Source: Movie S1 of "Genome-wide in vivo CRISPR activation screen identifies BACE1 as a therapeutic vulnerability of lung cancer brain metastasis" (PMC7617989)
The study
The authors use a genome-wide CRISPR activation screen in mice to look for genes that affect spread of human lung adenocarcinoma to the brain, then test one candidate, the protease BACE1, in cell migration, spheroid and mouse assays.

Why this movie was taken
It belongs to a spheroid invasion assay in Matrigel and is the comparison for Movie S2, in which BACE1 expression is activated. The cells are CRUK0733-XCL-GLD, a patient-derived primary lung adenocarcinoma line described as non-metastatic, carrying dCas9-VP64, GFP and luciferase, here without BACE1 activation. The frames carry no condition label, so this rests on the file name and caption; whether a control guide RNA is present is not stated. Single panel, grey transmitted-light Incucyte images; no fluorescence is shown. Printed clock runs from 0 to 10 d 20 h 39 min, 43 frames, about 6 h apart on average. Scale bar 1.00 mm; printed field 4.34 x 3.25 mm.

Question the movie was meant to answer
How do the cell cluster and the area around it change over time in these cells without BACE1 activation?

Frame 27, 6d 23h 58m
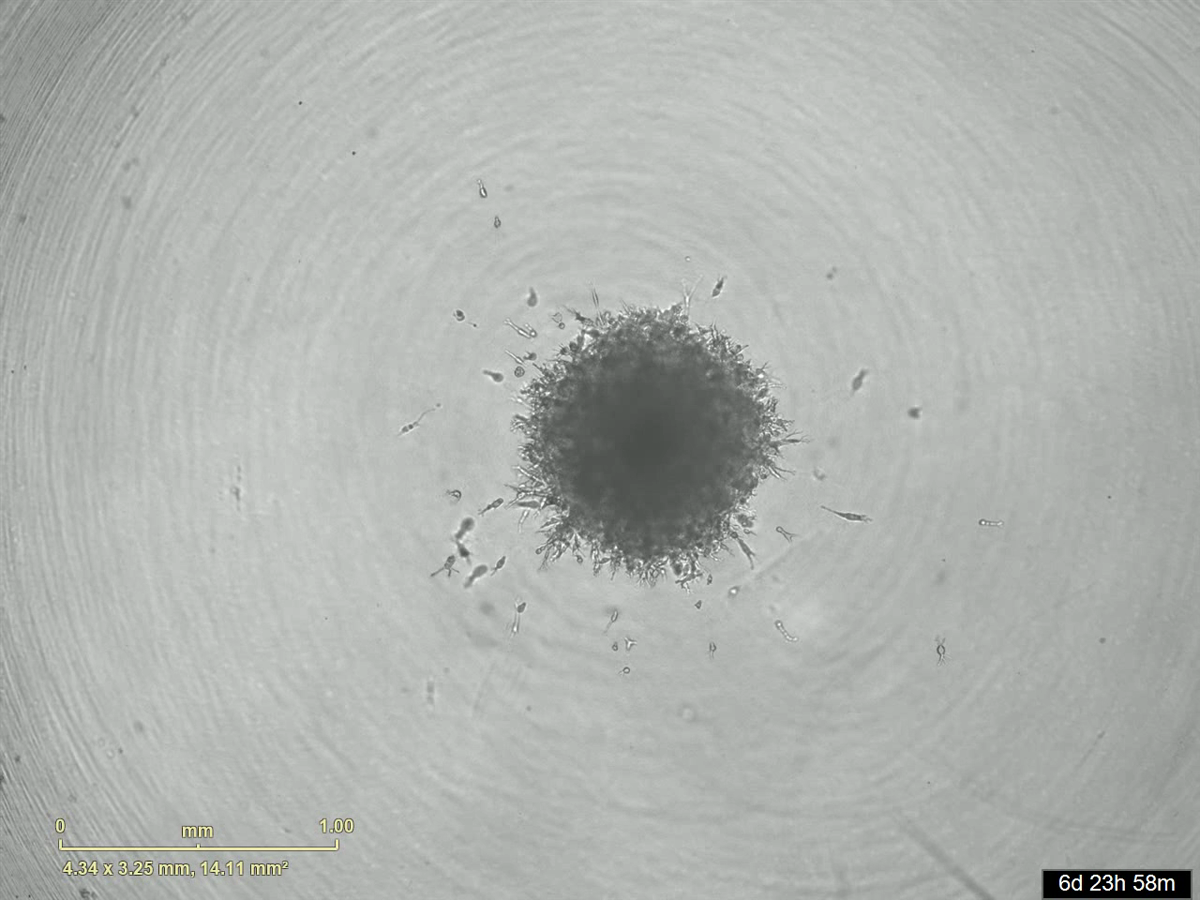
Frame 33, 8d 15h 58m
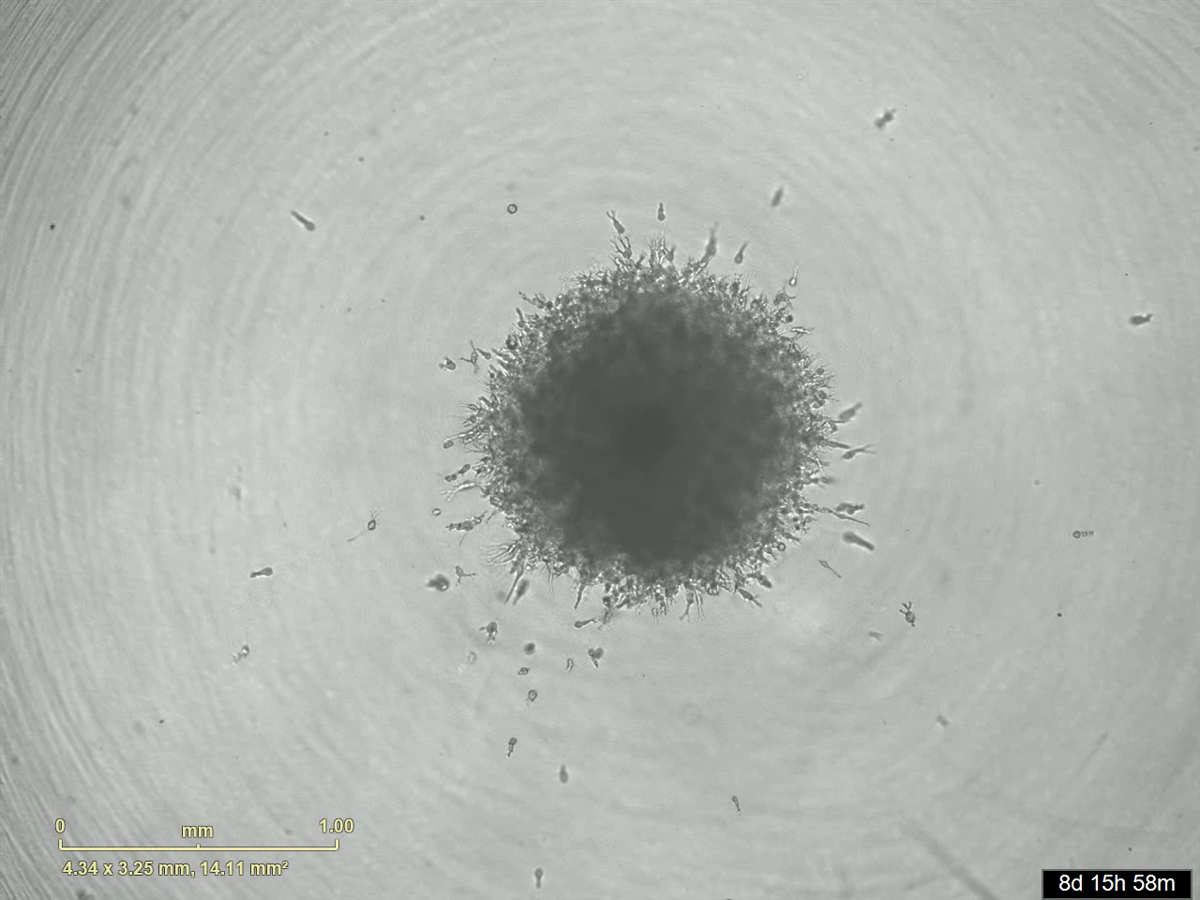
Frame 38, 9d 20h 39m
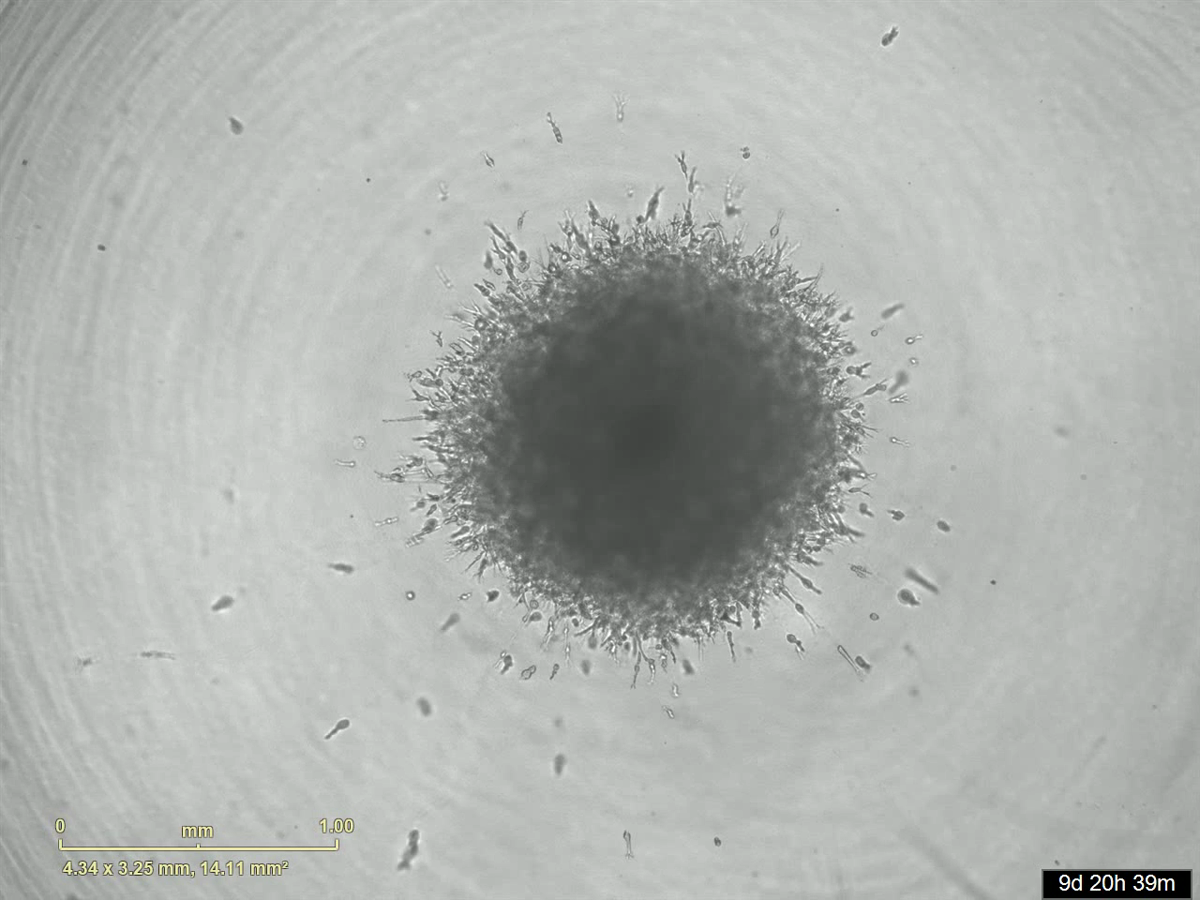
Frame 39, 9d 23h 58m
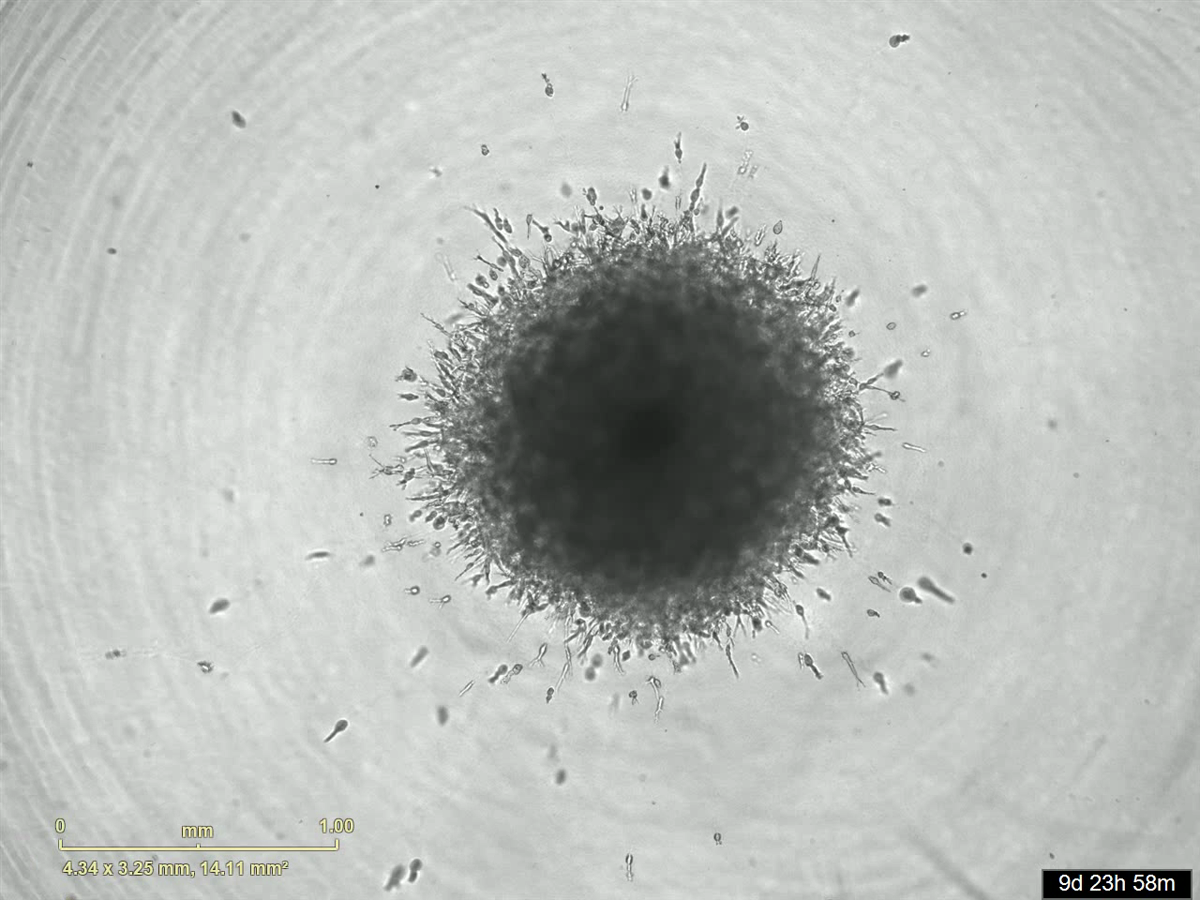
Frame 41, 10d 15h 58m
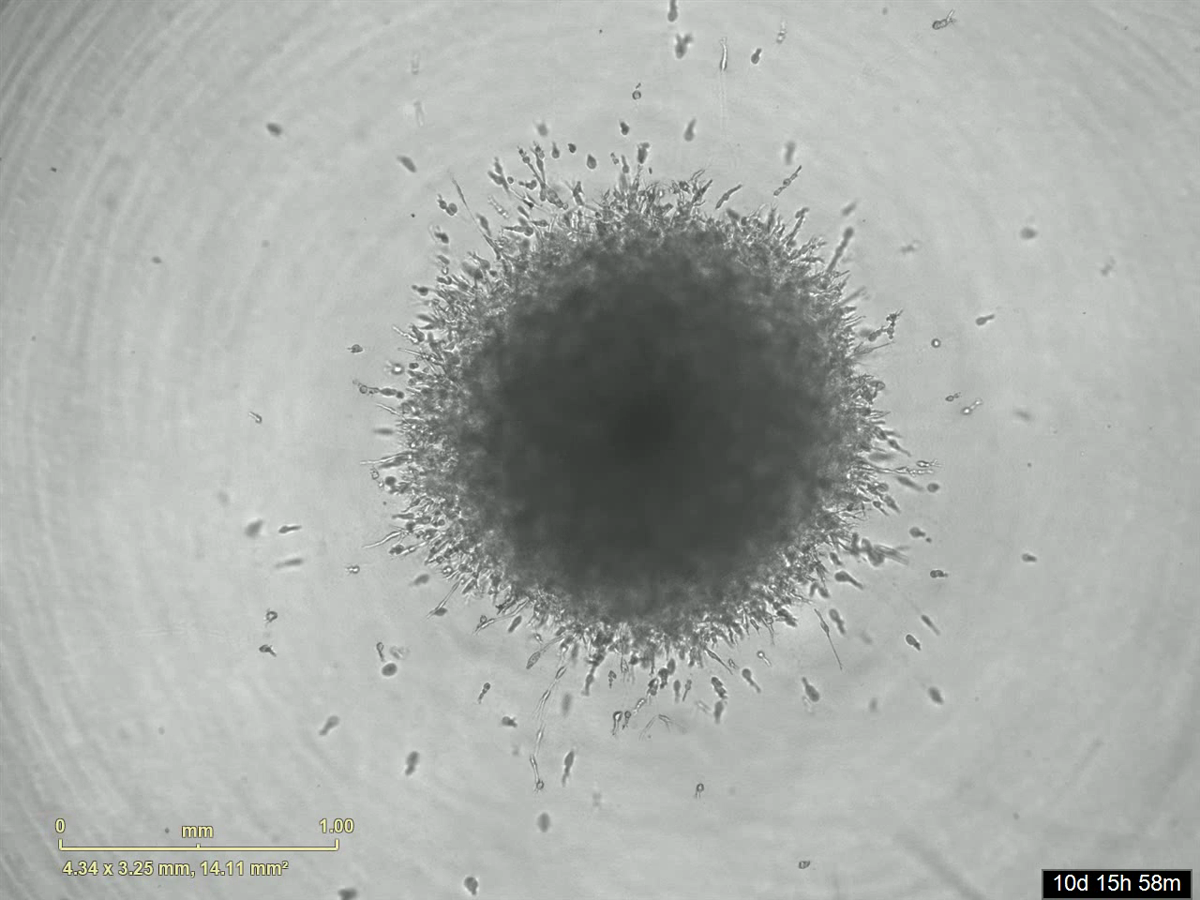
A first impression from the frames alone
One cell makes a long outward excursion and then heads back to its parent spheroid. Seen: a probable single cell travels outward for about a day, slows near 8d 16h to 8d 21h, then comes back toward the rim faster than nearby debris drifts. Inference: passive carriage alone cannot explain the return. It could be random turning, re-use of its own track, alignment along strained matrix, or chemotaxis to the spheroid. An active return would resemble tumour self-seeding, known from other work. The background treats invasion as outward only.

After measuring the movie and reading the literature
Escaped lung cancer cell turns back toward spheroid
One lone lung cancer cell, among roughly 16 followed far from their parent cell ball, crawled more than a millimetre out, stopped, and over the next day crawled much of the way back, four to five times faster than the gel around it crept inward; why it turned is untested, and it was not shown to rejoin the ball.

What cannot be tested comes first: no cue, no gel strain and no cell height was imaged, and frames are 3-8 h apart. The movie can show that a cell turned back, not why.

The turn is real, in one cell. It runs out on the right side at about 35-40 um/h, slows, and reaches 1834 um from the spheroid centre at 8 d 16 h, about 1 mm beyond the spiky rim. It nearly stalls for some eight hours, then moves inward at about 40 um/h for two intervals, to 1085 um at 9 d 16 h. The field is sparse, and an automatic linker joined frames 29-36; the step to frame 37 rests on inspection.

The gel itself creeps inward, typically 4-13 um/h, while plate dirt stays fixed. Specks on the same side moved 7-11 um/h as the cell moved 40. About 557 of 749 um remains after correction. The first reader was right that passive carriage alone cannot explain it.

After frame 37 two blurred cells could be the traveller; one stalls at the rim, the other goes out again. This is a return toward, not into, the spheroid.

How rare is it? Of 20 far track pieces, about 16 after setting aside edge marks, only this one came back by more than 150 um after correction. The other cells made 104 outward and 4 inward steps above 10 um/h, none inward above 20. A random walk built from the cell's own steps gives 3-9% per day, but that is circular. With the cell left out, the chance is near zero for independent steps and at most 1.5% per day under generous persistence. That counts against an ordinary random turn. The linker loses fast steps, including one of this cell's, so reversals are undercounted. Two partial inward swings were seen by eye, one late in this movie and one in the BACE1-activated movie, both with less certain identity. I keep a rare undirected turn as best guess, at only about 45%. Guidance by strained gel or its own track is open: the return lies within 20-120 um of the advected outward path. Homing is possible but has no positive test. No link to BACE1 can be claimed.

The source paper plots invaded area only (Fig. 3I-J, methods, Fig. S3). Inward steps of cells leaving spheroids are published (PMC12369984), as is inward gel displacement (PMC7192581). What is left is the length and duration of one return.

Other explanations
1. Gel contraction alone: excluded as sole cause for f35-37; it supplies about a quarter of the return. <3%.
2. Two cells joined in one track: about 5% for f28-37 (sparse field; linker agrees to f36); open after f37.
3. Guidance along radially strained gel or its own track: about 25%. The return lies within about 20-120 um of the drift-advected outward path, compatible but weak; gel strain was not imaged.
4. Chemotaxis or homing to the spheroid: about 10%. For: a day-long inward heading that the other cells do not show. Against: 104 outward to 4 inward steps in the rest, 1 of about 16 far tracks, no re-entry, no source test.
5. Sliding down the U-bottom well (U-bottom plates, 17.5% Matrigel): about 5%. Against: standstill then acceleration, elongated shape, other far cells do not slide. Cell height unknown because it is out of focus.
6. Other or mixed cause, such as a cell-state change: the remainder, about 7%, untested.

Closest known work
Nearest: PMC12369984 (opened, passages): MDA-MB-231 spheroids in collagen; escaped cells move as a random walk without long memory, blebbing cells make nearly equal outward and inward radial steps, filopodial cells the largest outward steps. Same: inward steps of escaped cells are known. Differs and left as new: a lung adenocarcinoma cell in dilute Matrigel, a single excursion of more than 1 mm with a roughly 24 h sustained return; n = 1 clear case.
PMC7192581 (opened, passages): spheroids pull collagen inward, about 200 um near the surface in 24 h. Same kind of creep; no returning cells in passages read.
PMC8887745 (opened, passages): invasion modelled as Brownian steps biased along fibres; no returning cells in passages read.
PMC6995242 (opened, passages): spheroid assay with trajectories; no return in passages read.
PMC6668432, PMC4808010 (not opened, abstract openings): self-seeding by circulating tumour cells in mice; different route and scale.

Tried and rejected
Stage shift as cause: small against 749 um. Gel creep alone: rejected by local specks. Track swap in f28-37: judged unlikely. Re-entry: not supported. My first claim that one such return is "unsurprising" and reversal "ordinary": withdrawn, because the leave-one-out null went against it. A round dark cell at right moved 1038 to 792 um over f28-31, about -15 um/h; too near creep speed to count. Equal inward and outward turning: rejected, outward dominates. Tests needed but not possible here: short-interval labelled tracking with beads, a second spheroid or conditioned-medium source, height of the cell. Searches found no direct match for cells rejoining a spheroid.

